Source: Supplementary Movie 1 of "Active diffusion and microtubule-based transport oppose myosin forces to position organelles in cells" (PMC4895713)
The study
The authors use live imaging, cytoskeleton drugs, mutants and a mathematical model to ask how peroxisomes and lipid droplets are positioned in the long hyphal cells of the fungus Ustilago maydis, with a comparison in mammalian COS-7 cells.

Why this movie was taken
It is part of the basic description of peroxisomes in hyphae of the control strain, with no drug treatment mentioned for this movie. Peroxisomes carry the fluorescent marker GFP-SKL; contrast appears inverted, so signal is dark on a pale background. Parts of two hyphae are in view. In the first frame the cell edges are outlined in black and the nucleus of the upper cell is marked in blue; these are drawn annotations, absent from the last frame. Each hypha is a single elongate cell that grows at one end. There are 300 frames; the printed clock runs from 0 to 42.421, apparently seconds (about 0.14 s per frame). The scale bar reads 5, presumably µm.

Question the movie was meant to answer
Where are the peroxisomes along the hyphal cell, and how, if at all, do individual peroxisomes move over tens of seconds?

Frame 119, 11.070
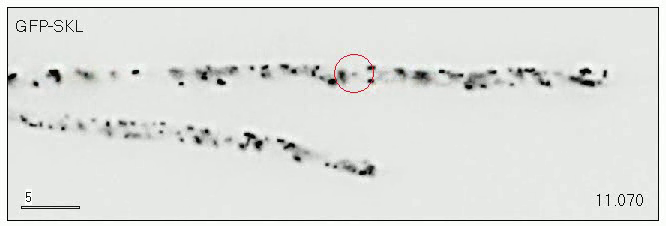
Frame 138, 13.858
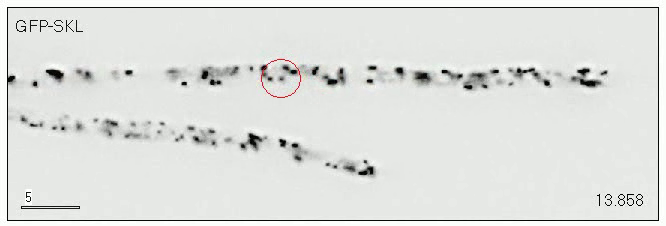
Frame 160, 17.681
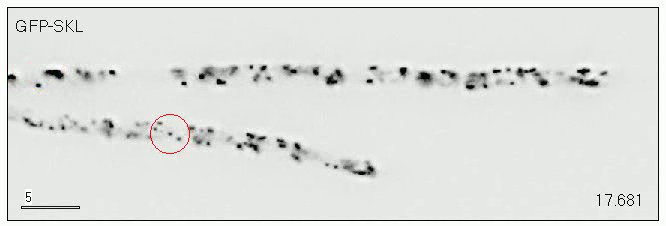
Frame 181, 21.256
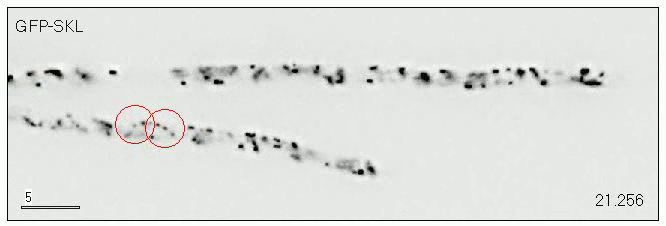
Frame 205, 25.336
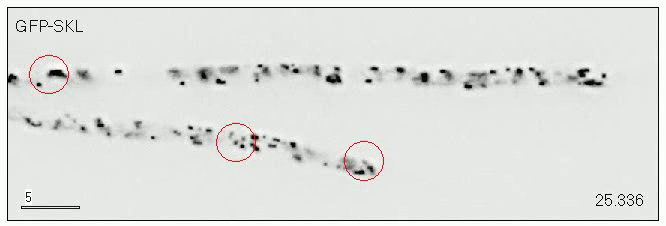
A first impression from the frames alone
A dim rod-like peroxisome stays in place for about 14 s while its long axis turns repeatedly. Seen: a faint elongated signal keeps nearly the same place along the hypha, within a few tenths of a µm, from about 10.6 to 25 s, while its apparent orientation goes from oblique to crosswise and back, including a tilt the other way (compare frames 120, 154, 163, 171, 180 and 188). The notes mention turning only much later, for a peroxisome in this region. Inference: holding position while turning would fit a pivot, such as one end attached to the ER, cortex or a microtubule, or a rod in a small cage of crowded cytoplasm. Faintness and few pixels limit confidence.

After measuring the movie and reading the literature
A rod-shaped peroxisome turns about its middle
One small rod-shaped peroxisome in a fungal hypha turned through about 150 degrees in 13 seconds while moving less than 0.4 micrometre along the cell, pivoting about its middle rather than at an end, which looks like ordinary random motion with weak local confinement, although another rod nearby turned off-centre while travelling.

Most peroxisomes in Ustilago hyphae are not being carried anywhere; they jostle. The question is whether one dim rod does something different by turning while keeping its place.

What could not be tested comes first. This movie has no ER, cortex or microtubule marker, so the cause of the turning is inferred. Comparison rods were hand-picked, giving examples and not rates.

The rod is real. It is visible throughout frames 112-205, about 0.7 µm long, with no dip in 87 of 87 usable profiles, so it is not two equal spots. Its long axis swings forward and back through 152 degrees against about 5 degrees of noise. It stays within 0.36 µm along the cell but wanders up to 0.67 µm across it, so 'holds its place' applies only along the hypha.

A rod hinged at one end should have one quiet end. In this rod the quietest point is the centre (0.02 µm offset, half-length 0.36), and both ends vary about three times more. The method recovers a simulated end hinge. End attachment is therefore not supported here; a loose central link or soft cage remains open.

Elsewhere the picture is mixed. A Movie 6 rod turned 172 degrees about its centre, its nearest tip 0.4-0.9 µm from the brightest microtubule. One benomyl rod in Movie 4 turned 184 degrees about its centre; the other turned only about 63. Under CCCP movement nearly stopped. Against a general rule, a second rod in the main movie turned 174 degrees about a point 0.26 µm off-centre while travelling 0.98 µm. So 3 of 4 strongly turning rods, not all, turned centrally in place.

Is the stillness unusual? At the paper's mean axial diffusion such a small range has 0.1% probability, but 28% at 0.003 µm²/s, and this rod was chosen for staying put. Rotation relative to translation is 25 per µm² at 2 s: too high for a free 0.74 µm rod (P = 0.009), compatible with 0.5 µm (P = 0.17). The ratio grows with lag. Both hint at soft confinement, already suggested by the authors' 'slightly restricted' MSD.

The source paper tracks centres and explains random motion by active diffusion. I found no orientation measurement in what I read. Rotating cargo and peroxisome tethering are known in other cells. The observation is confirmed, the end-pivot idea fails for this rod, the cage idea is undecided, and ordinary active random motion is the simplest account.

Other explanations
1. One fixed end (ER, cortex, microtubule): not supported for the target, about 0.03; open for main-movie rod 2.
2. Soft cage of crowded cytoplasm or flexible central tether as the dominant cause: about 0.22. For: ratio grows with lag, P = 0.009 for the longer rod length. Peroxisome-ER tethering restricts motion in human cells. Untested here.
3. Microtubule contact as the pivot: untested on the target. In 1 Movie 6 rod the nearest tip lay 0.4-0.9 µm from the brightest visible microtubule, and 1 of 2 benomyl rods turned 184 deg, so contact is not required in those cases.
4. Two unresolved spots: about 0.03; 0 of 87 profiles had a dip. Strongly unequal spots not excluded.
5. Noise or compression: rejected (5 against 152 deg).
6. Out-of-plane tilt: contributes (long sigma shortens near 18 s) and can inflate in-plane angle; cannot be removed from one plane.

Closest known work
PMC4895713 (source; opened) is nearest: same random, ATP-dependent, slightly restricted motion, centres only. What is left as new is only the rotational part, measured on a few rods.
PMC5176036 (opened, passages): reviews the same active diffusion as turbulence from moving early endosomes; no rotation in passages returned.
PMC5294785 (opened, passages): ACBD5-VAPB attaches peroxisomes to ER and restricts their movement in human fibroblasts; no turning.
PMC5638882 (opened, passages): endocytosed gold nanorods show active rotational diffusion and quiet periods; same kind of motion, different cargo.
PMC10008531 (opened, passages): mitochondrial orientation follows microtubules; alignment, not turning, in passages returned.
PMC7614090 (abstract only): compares translational and rotational modes of a particle in MCF-7 cytoplasm.
Seven searches found no measurement of natural peroxisome rotation.

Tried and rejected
Main-movie rod 2 was first tracked from a wrong object at frame 226 (those numbers not used) and retracked from 228: it contradicts universal central turning. Movie 5 rod: overlay shows shape changes and a merge, fitted length 1.7 µm, and I assumed 60 px for the scale bar although its measured length was 66; excluded although its offset was off-centre (0.38 µm). CCCP round-spot angles are meaningless (aspect 1.04); the CCCP elongated object (aspect 1.27) is a weak negative control. Two-spot dip test: none. Frame-difference check found no exactly repeated frames in the main movie.

